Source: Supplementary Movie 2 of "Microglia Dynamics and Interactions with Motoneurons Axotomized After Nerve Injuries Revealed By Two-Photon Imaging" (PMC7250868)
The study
The authors cut one sciatic nerve in adult CX3CR1-GFP mice, later prepare 350 µm-thick living spinal cord slices, and film microglia by two-photon microscopy on the injured and uninjured sides to compare their behaviour.

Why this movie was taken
It is the control recording, from the ventral horn contralateral to the nerve injury, 3 days after the cut. Microglia express GFP from the Cx3cr1 locus, shown in white; motoneurons are not visible in this channel. Single panel, a 3D view of a volume about 26 µm deep inside a box with a grid (no scale given for the grid). One volume about every 1 min 2.6 s, for about 45 min 53 s. The printed clock runs from 0 to 43 s; it appears to count one second per time point, so it is not real time. A colour bar marked "Time" is at bottom right.

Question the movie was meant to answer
What do the cell body and processes of a microglia on the uninjured side do over time, and how much does the cell's shape change?

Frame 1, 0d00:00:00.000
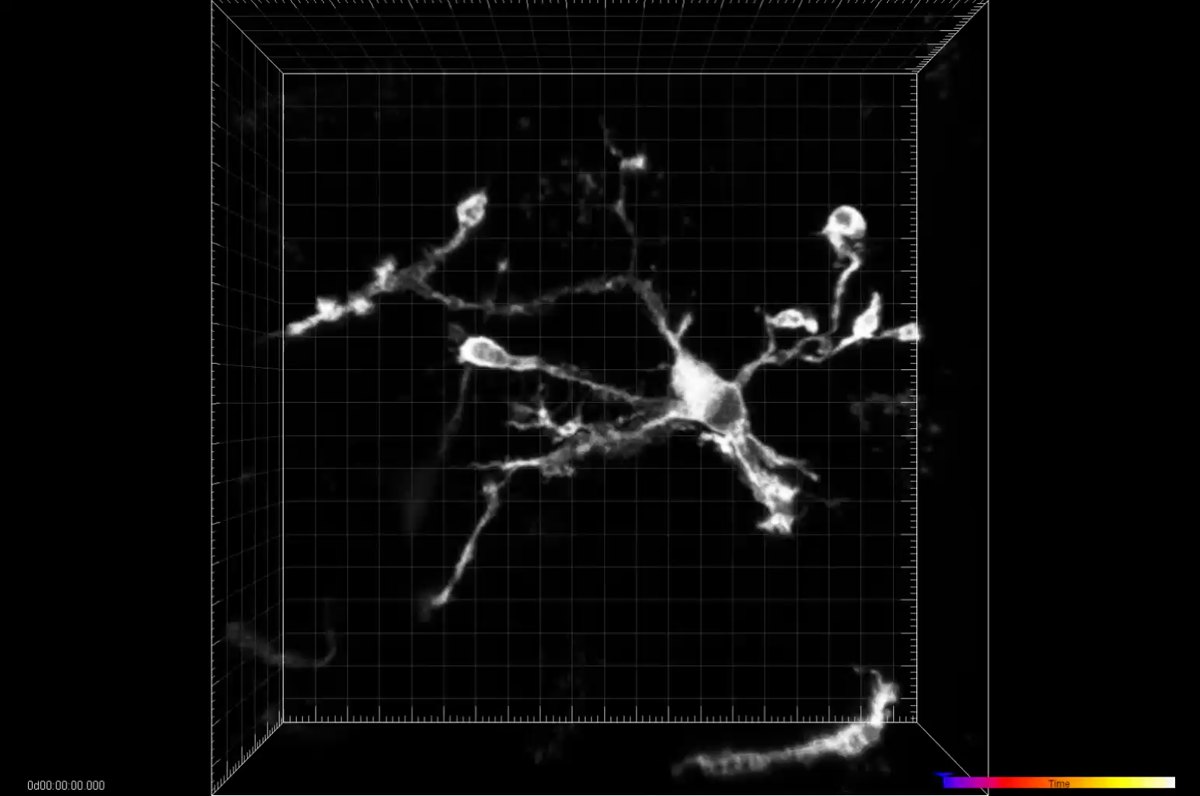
The system is a single microglial cell, a resident macrophage of the spinal cord, in the ventral horn on the uninjured side. GFP made from the Cx3cr1 locus fills its cytoplasm, so the whole arbor is visible, while the motoneurons and synapses around it are not. In intact CNS, microglia usually keep the cell body in place while actin-driven processes extend and retract, sampling neurons and debris. In brain slices, P2Y12 steers processes toward ATP, but this everyday surveying does not need it (PMC5783715). The experiment asks how much of this motility and shape change occurs without axotomized motoneurons nearby, as a baseline for the injured side.

At the start, the cell is ramified rather than amoeboid: a compact soma sends several long, branched primary processes in different directions. The paler rounded area in the soma could be the nucleus, but a large vacuole fits at least as well, since free GFP usually enters nuclei. Several processes end in swollen bulbs with GFP-poor centres, which suggests cytoplasm wrapped around a vacuole or engulfed material, as in phagocytic cups. Others carry ruffled, sheet-like expansions near the soma, suggesting active membrane. This is therefore a surveying cell that may also be phagocytic, perhaps partly responding to slicing damage. One still frame cannot show movement; another GFP-positive process nearby probably belongs to a neighbour.

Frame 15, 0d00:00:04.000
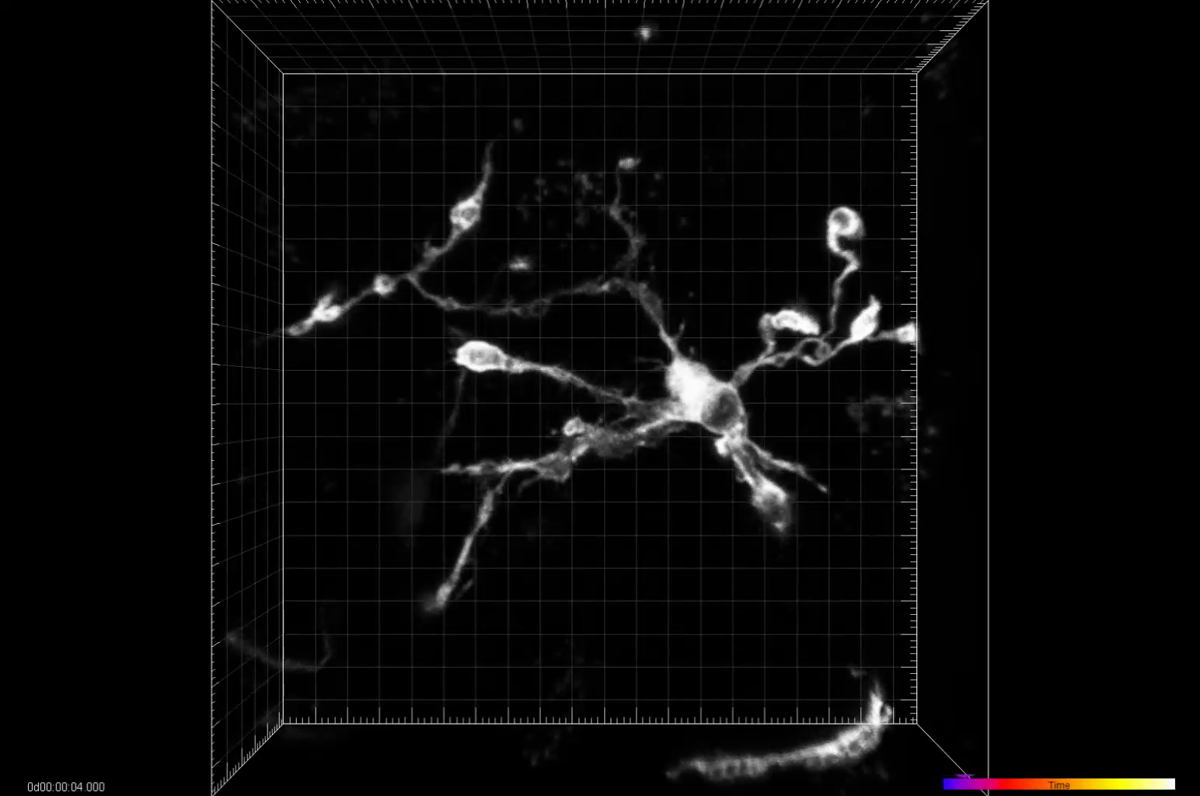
Over about four minutes of real time, the microglia remodels its outer arbor while the soma and main branches stay in place, as expected of a surveying cell rather than a migrating one. Growth and withdrawal run side by side. A thin process soon emerges beyond the upper-left bulb and lengthens, and the side tip of the lower-left branch advances. Meanwhile, a cluster of fine, filopodia-like projections left of the soma shortens into a rounded knob, and the spur above the soma shrinks. Local actin assembly probably drives the extensions, while its disassembly or contraction withdraws neighbouring ones, so each branch seems to be controlled separately.

The ruffled process below the soma changes fastest. Its dense head more than doubles in signal within about a minute, then loses about four fifths of it in a single one-minute step, leaving a smaller, blurred bulb. The head has probably been pulled back, although the blur means some of it may have slipped out of the imaged depth. The hollow upper-right bulb persists, its rim becoming more hook-like. The upper-left bulb is no longer an ending, so my phagocytic-cup reading is weaker there; no engulfment is visible.

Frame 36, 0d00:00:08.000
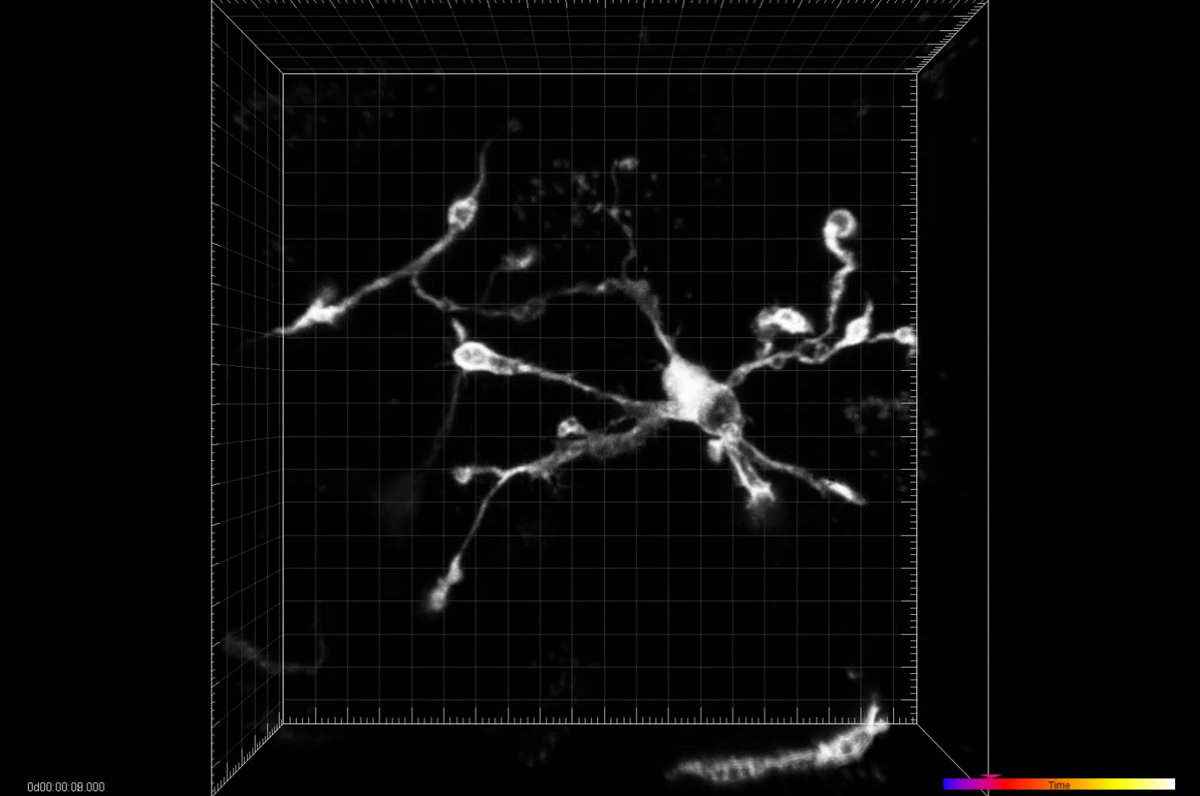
The microglia keeps its soma and main branches in place while it redistributes growth between neighbouring processes, so this is still local surveying rather than migration. Over about five minutes, the terminal bulb on the ruffled process below the soma shrinks back into a short, splayed tip, with a faint blur beyond it that may be membrane below the imaged depth. The slender process beside it changes little in length at first, then swells at its end and, within the last minute, pushes outward by about a third with a dense, elongated head. Probably actin assembly drives that advance and cytoplasm flows in behind it; whether material passes from the retracting neighbour cannot be told.

Elsewhere, a varicosity on the far upper-left branch flattens into its shaft as that branch's outer tip advances, while the lower-left branches end the interval with new swellings. Bulbs therefore form and disperse within minutes, making many of them likelier to be transient growth-cone-like endings than phagosomes. The hooked upper-right ending persists, so engulfment there remains possible but unproven.

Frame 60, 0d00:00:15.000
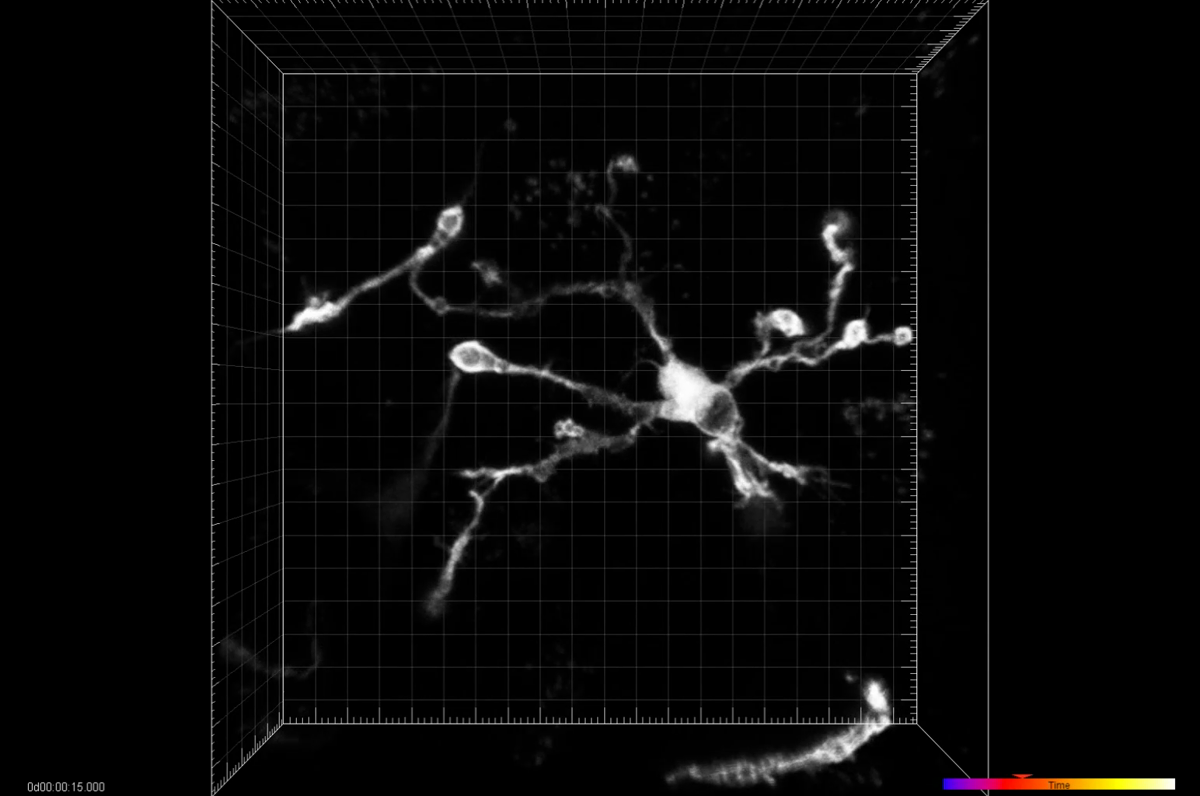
The microglia's surveying is now clearly cyclical: the same branch retracts, advances and collapses within about six minutes while the soma stays in place. The dense-headed process below the soma first pulls back into a club, then pushes out again to the same length as before, and finally its head frays and withdraws, leaving a few thin filaments ahead. These could be retraction fibres still attached to the matrix or new filopodia.

On the lower-left branch, a swelling moves toward the soma, then disperses as the outer shaft thickens and kinks. That suggests cytoplasm shifting along the branch, perhaps driven by local actomyosin contraction. The ruffled membrane nearer the soma also narrows, and a fine curved spur grows from the soma.

The thin extension beyond the upper-left bulb largely withdraws, so that bulb is nearly an ending again, still hollow. The upper-right hook loses much of its rim without visible uptake; a faint blurred ring stays where the rim was, so it may have bent out of the imaged depth rather than dissolved, and the phagocytic reading there stays open. Considerable motility thus occurs on the uninjured side, although slicing may contribute.

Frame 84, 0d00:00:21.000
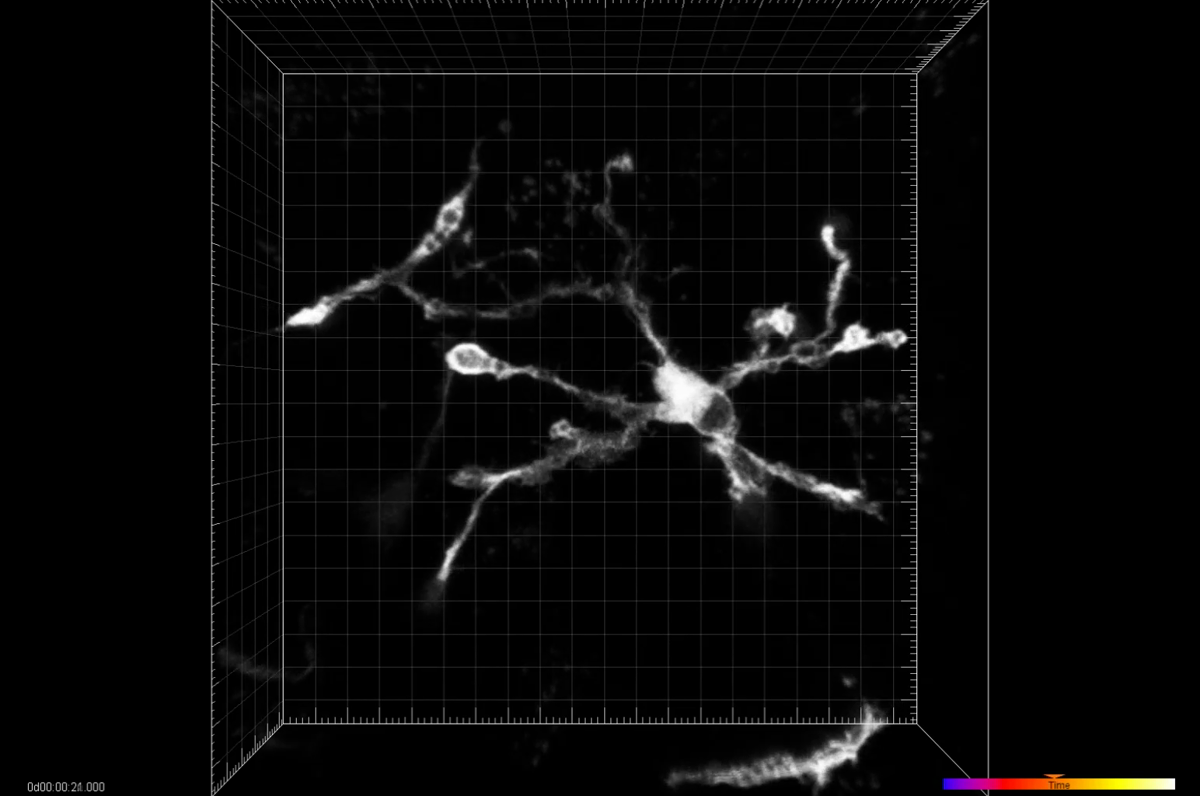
The microglia now sends the same process below its soma out again, somewhat further than on its earlier advances, while the soma stays anchored. The frayed end first shortens, and most of the filaments ahead of it fade. After about three minutes the stump rounds into a knob, which then advances, nearly doubling the process's length in the next three minutes, and finally splays into fine tips. Rebuilding along the same line suggests a persistent local cue or a permissive path in the matrix; renewed actin assembly probably drives it. The ruffled neighbour briefly puts out a faint loop of membrane, then withdraws as its sister grows, an opposition that could be coincidental.

Elsewhere, the lower-left branch broadens its ruffled membrane again and swells at its side tip, while its outer shaft smooths and thins and its far end fades to a blur, thinning or sinking out of the imaged depth. The upper-left bulb stretches into a spindle with several GFP-poor gaps as its extension regrows, so it fits a transient varicosity better than a phagosome. The upper-right hook has condensed into a club. The hollow bulb on the mid-left process barely changes, so not all bulbs are short-lived.

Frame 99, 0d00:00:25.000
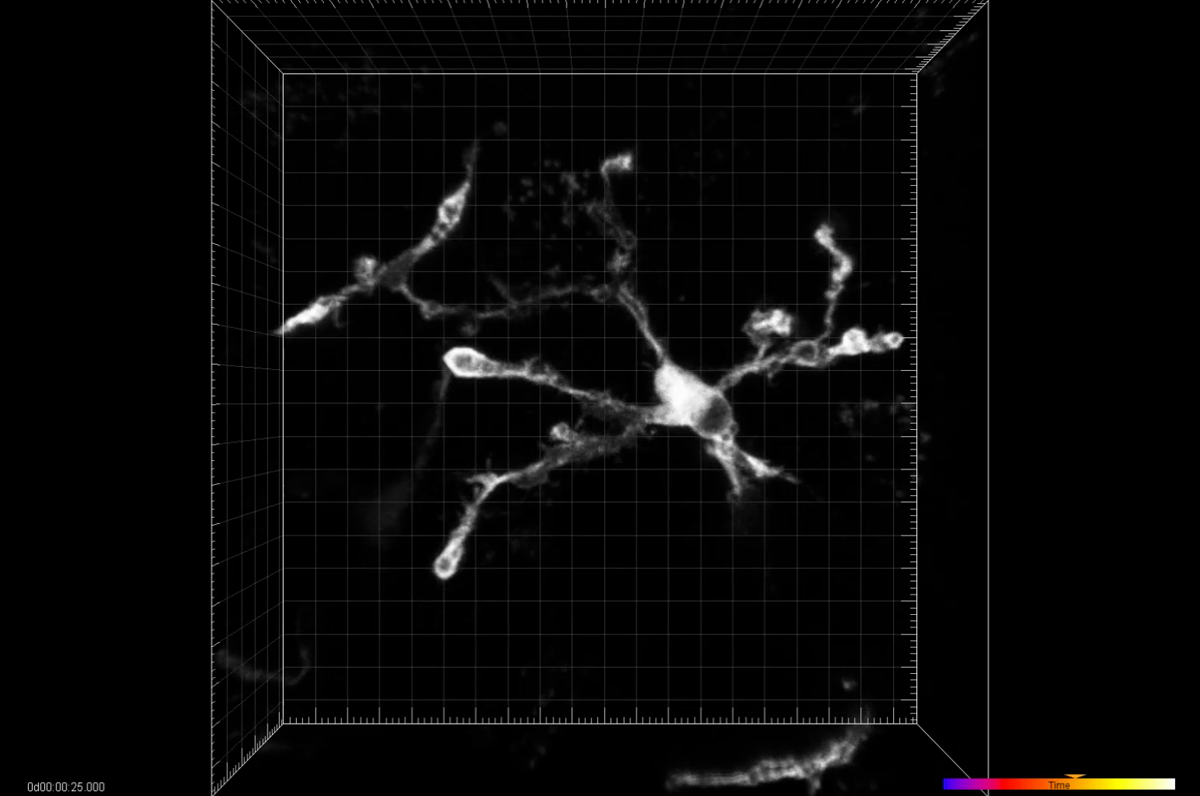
The microglia takes back the process below its soma that it had just extended, a third collapse along that line, while the soma stays put. Withdrawal is quick at first: within about a minute the tip frays and shortens, leaving a thin filament ahead that then fades. A slower retreat follows, to a short pointed stub. The ruffled neighbour narrows as well, instead of growing, which weakens the idea that the two trade material.

On the lower-left branch, the side tip shrinks to a spur. The outer end, previously thin and faint, draws back slightly and gathers into a hollow bulb as its shaft thickens, probably cytoplasm collecting at a retracting end; no engulfment is visible. Meanwhile, the far upper-left tip probes with a fine filament, then thickens along it, consistent with a filopodium leading and cytoplasm filling in behind. A knob also appears on that branch within the last minute or so. The mid-left bulb persists, only becoming more pointed.

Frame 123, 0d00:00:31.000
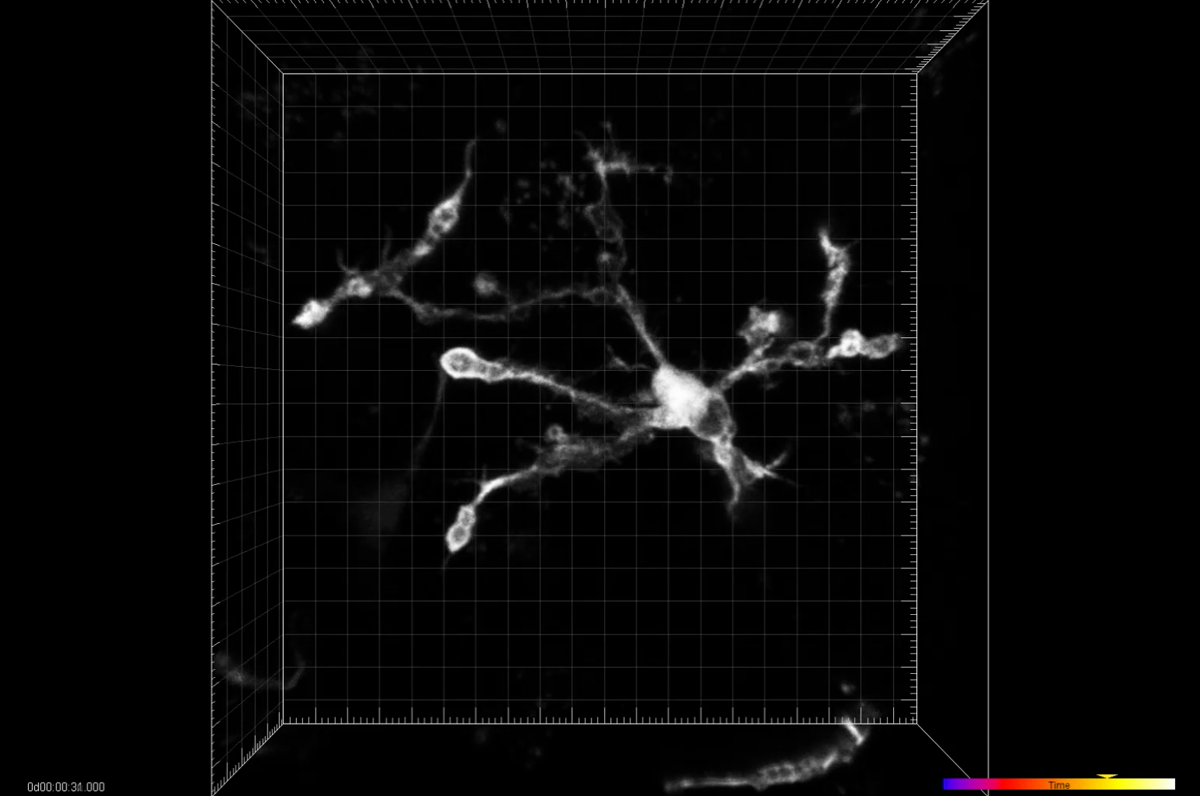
The microglia shifts its activity outward, withdrawing some branches and probing from others while the soma stays put. The lower-left branch keeps retracting: its side spur is absorbed within minutes, and the hollow end bulb moves inward and divides into two beads. A thin filament is left beyond the tip, probably a retraction fibre still attached to the matrix. Beading during withdrawal fits cytoplasm being squeezed unevenly along the shaft. Both beads keep GFP-poor centres, however, so a vacuole or phagosome carried inward with the retracting end remains possible. The far upper-left tip also pulls back and condenses, while fine filopodia sprout behind it.

Growth appears instead at the end of the process above the soma, which first lengthens sideways and later splits into thin, frayed arms. A faint ruffle on the horizontal branch seems to gather into a rounded knob. Below the soma, the stub that repeatedly collapsed forks into fine spurs without another long advance so far, so any local cue there may be weakening. The mid-left bulb persists, while the membrane web near its base thins.

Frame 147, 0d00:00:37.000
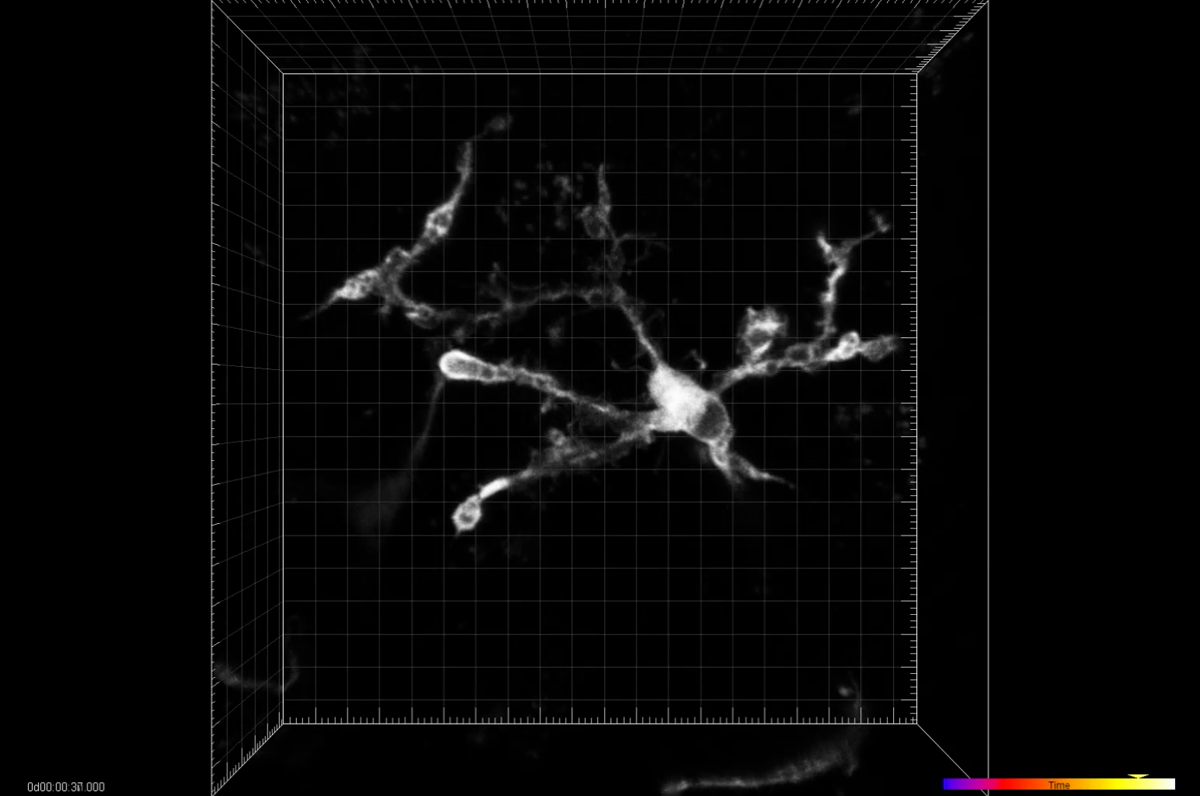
The microglia withdraws several of its left-hand branches while opening new probes elsewhere, with the soma still anchored. The process above the soma holds its frayed arms at first, then loses them over several minutes to a single shorter spike. Beside it, the knob over the horizontal branch rises as a stalked, ruffled side process, then collapses into low membrane folds, a complete probing cycle in about six minutes. The far upper-left tip retreats steadily, trailing a thin filament, probably a retraction fibre.

On the lower-left branch, the two beads merge into one hollow bulb that moves inward as the shaft behind it condenses; a side filopodium appears and vanishes. The mid-left bulb keeps its GFP-poor centre, which is by now more distinct than early in the recording and only pales slightly in the last volume. At least one hollow ending is therefore long-lived, and a vacuole there remains possible.

Growth continues on the upper-right branch, where a fine, knob-tipped process emerges and thickens. Below the soma, the forked spurs resolve into one tapered tip, suggesting that the cell keeps one prong and withdraws the other.

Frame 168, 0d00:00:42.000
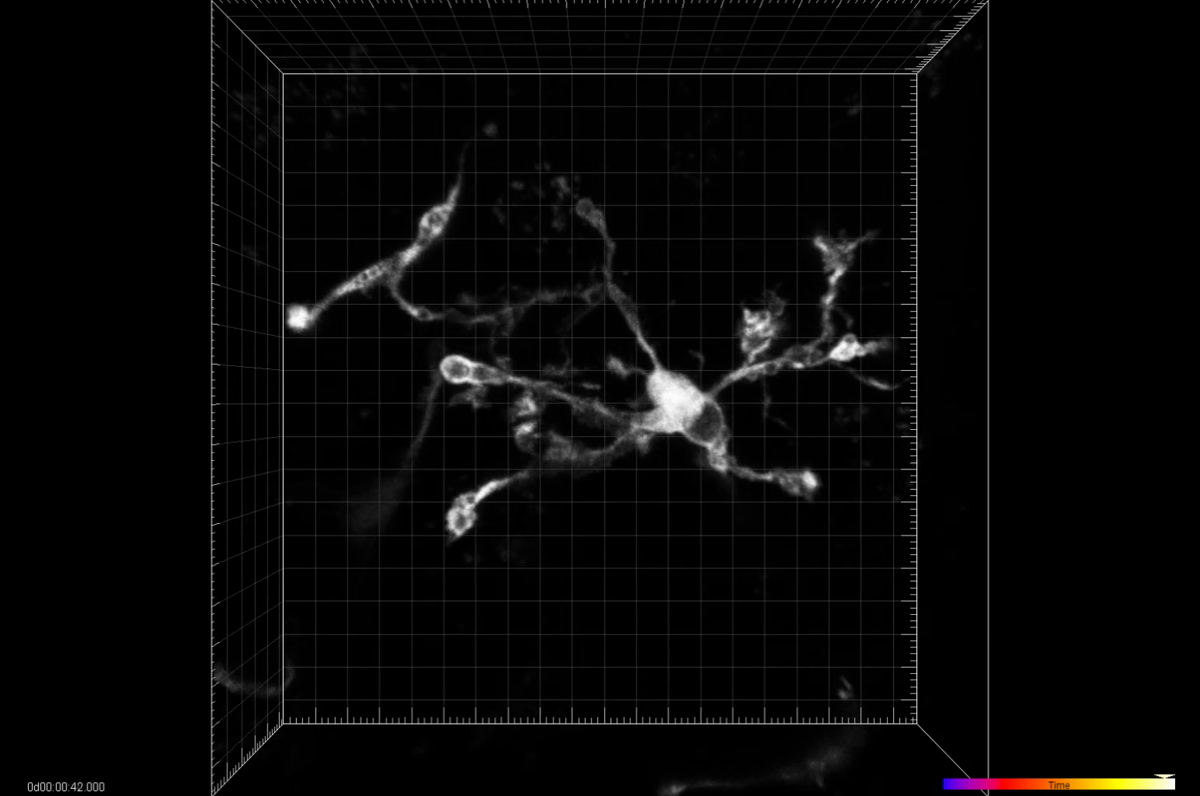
The microglia is still surveying: it builds new probing tips on both sides while its soma and main branches hold position. Below the soma, the tapered process barely lengthens and is drawn back, then pushes out again and forms a ruffled, dense head within the last two minutes or so. This renewed advance along the old line counters my idea that a cue there was weakening.

At the far upper-left tip, a thin filament extends first, then a dense knob forms at its end as the branch behind smooths, consistent with a filopodium leading and cytoplasm following. A folded ruffle appears in the gap between the mid-left process and the lower-left branch, probably growing from the mid-left side, where a small forked spur stood just before. The process above the soma loses its spike and side filopodia, so the hollow swelling along it becomes its ending.

On the right, the stalked ruffle present from the start loosens, sends up a second arm and refolds. The branch beside it puts out a small tuft that becomes a long, slender process within about a minute. The mid-left bulb stays sharply hollow, with a row of smaller GFP-poor compartments behind it. Uninjured-side shape change is thus considerable, but mostly peripheral.

